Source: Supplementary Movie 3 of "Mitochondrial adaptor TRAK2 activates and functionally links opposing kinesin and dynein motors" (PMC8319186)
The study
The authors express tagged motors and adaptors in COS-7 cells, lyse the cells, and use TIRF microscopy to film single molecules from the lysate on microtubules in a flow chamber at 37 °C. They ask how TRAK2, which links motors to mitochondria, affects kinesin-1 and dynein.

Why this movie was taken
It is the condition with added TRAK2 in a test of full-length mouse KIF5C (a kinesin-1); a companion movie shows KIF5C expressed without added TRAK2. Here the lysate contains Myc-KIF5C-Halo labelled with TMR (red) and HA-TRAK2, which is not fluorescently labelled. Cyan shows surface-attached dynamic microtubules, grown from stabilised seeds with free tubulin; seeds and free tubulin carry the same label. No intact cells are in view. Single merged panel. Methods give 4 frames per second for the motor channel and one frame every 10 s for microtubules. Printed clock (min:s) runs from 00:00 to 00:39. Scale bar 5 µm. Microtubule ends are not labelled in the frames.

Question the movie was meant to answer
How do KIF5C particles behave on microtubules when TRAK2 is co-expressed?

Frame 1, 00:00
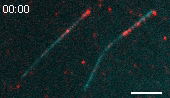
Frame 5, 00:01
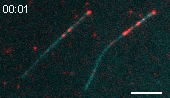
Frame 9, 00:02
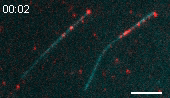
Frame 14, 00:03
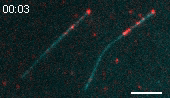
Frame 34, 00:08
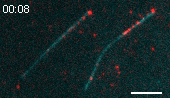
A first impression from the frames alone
KIF5C pools stay at ends that appear to grow, and become brighter. Seen: the loaded-end pools move outward by roughly 0.6 to 1 µm over 40 s relative to glass-bound particles, and the tubulin ends extend with them while the opposite ends hardly change. The pools also brighten. Knowledge: kinesin-1 normally steps toward plus ends, and plus ends grow faster. Inference: the pool may keep pace by fresh arrivals, by short steps of waiting motors onto new lattice, or by direct end binding. Retention of kinesin-1 at a growing end is notable because such ends often shed it. Tip flexing and tubulin images taken only every 10 s blur the growth rate.

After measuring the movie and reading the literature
Motor clusters stay on two microtubule ends
In one movie, clusters of the motor KIF5C sit at the tips of two microtubules for 40 seconds, creep outward and brighten, largely because arriving motors are kept; tip growth is secure on one of the two.

What cannot be shown comes first. Whether TRAK2 causes retention, and how long any one motor stays, cannot be tested with this material. Growth of the right-hand tip failed the cleaner test.

What is seen: red pools sit at the loaded ends of both microtubules (2 of 2) and advance about 0.8-1.0 µm and 0.55-0.65 µm in 40 s, with three glass spots still to 0.05 µm and one moving 0.1 µm. Both end brighter, 1.35- and 1.58-fold, while most glass spots dim. The left pool plateaus after 20 s; the right keeps rising.

Tubulin is refreshed only four times and red leaks into cyan. On the left, cyan jumps forward at updates and growth survives leak correction, about 0.6 µm in the last three updates. On the right, the edge fit gives 0.4 µm but update steps sum to nearly zero and the rise vanishes with stronger correction. Growth with the pool is therefore secure at 1 of 2 ends.

Delivery feeds the pools. Of five visible arrivals, four are followed by a brightness rise above the 95th percentile of control times; one is not. Timing statistics are modest: p = 0.063 for the left set, 0.039 for the single right event, and arrivals were picked by eye. The right pool also climbs between visible arrivals, so binding from solution may contribute. The left front moves while its rear lags for about 30 s, which fits motors filling new lattice better than a compact autonomous tip tracker.

Two facts point to ordinary causes. All 10 traced runs are slower (0.17-0.80 µm/s) than the published 1.0 ± 0.3 µm/s, and bright patches also sit still on the right lattice. Clusters, crowding or sticky particles may explain much of the retention.

It does not repeat: 0 of 4 other movies with visible microtubules show a pool, though only Movie 2 labels KIF5C and it lacks arrivals. The paper's KIF5C + TRAK2 kymographs show none either. I found no mention in the text read.

The nearest opened paper, on TRAK1 and kinesin-1, excludes plus-end accumulations from analysis, so accumulation is known. Left over is one end where a KIF5C pool advances with growth, against a background of truncated kinesin-1 leaving ends within half a second and KIF5B-560 being depleted at growing ends in cells.

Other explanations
1. Direct binding from solution or autonomous tip tracking (about 12%). For: right rise without visible runs; left peak shifts to the new tip and the rear fades after 34 s. Against: 4 of 5 arrival steps; rear lags for 30 s.
2. Sticky, clustered or multi-motor particles, so that retention is not special to ends (about 18%). For: all 10 traced runs slower than the published mean; two bright patches stay on the right lattice all movie. Against: those patches do not advance. This can combine with the best explanation.
3. Flexing, drift or focus (about 5%). Against: glass spots and lattice patches nearly still; pool lateral shift at most about 0.3 µm. For: small lateral shift on the left, and brightness depends on TIRF depth.
4. Colour leak making cyan appear to follow red: not excluded on the right; not sufficient on the left.

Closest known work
PMC7305210 (opened), nearest: TRAK1 with kinesin-1; Methods exclude 'stationary molecules accumulating at the microtubule plus-end'. Same: plus-end accumulation in a TRAK-kinesin-1 assay. Left as new: TRAK2 condition, and a pool that advances with a growing end and gains from arrivals.
PMC6899999 (opened): truncated kinesin-1 leaves ends in 0.46 s or less; here the group signal lasts 40 s but individual dwell is unknown.
PMC7710357 (opened): KIF5B-560 is less abundant on EB3-positive growing ends in cells. Opposite tendency.
PMC10011603 (opened): TRAK1/TRAK2 plus-end transport; no end pool in passages read.
PMC6139881 (abstract): kinesin-1 crowding. PMC5383399, PMC6028548 (abstracts): other kinesins that accumulate at plus ends.

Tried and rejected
Plain cyan edge fits as proof of growth (colour leak). Per-pixel leak subtraction (over-corrects). Treating the first matched right-end arrival as general: the full test gave 4 of 5, with p = 0.063 on the left. Comparing end brightness across movies (different display scaling). Repeated red frames, drift and bleaching were checked and do not explain the result.

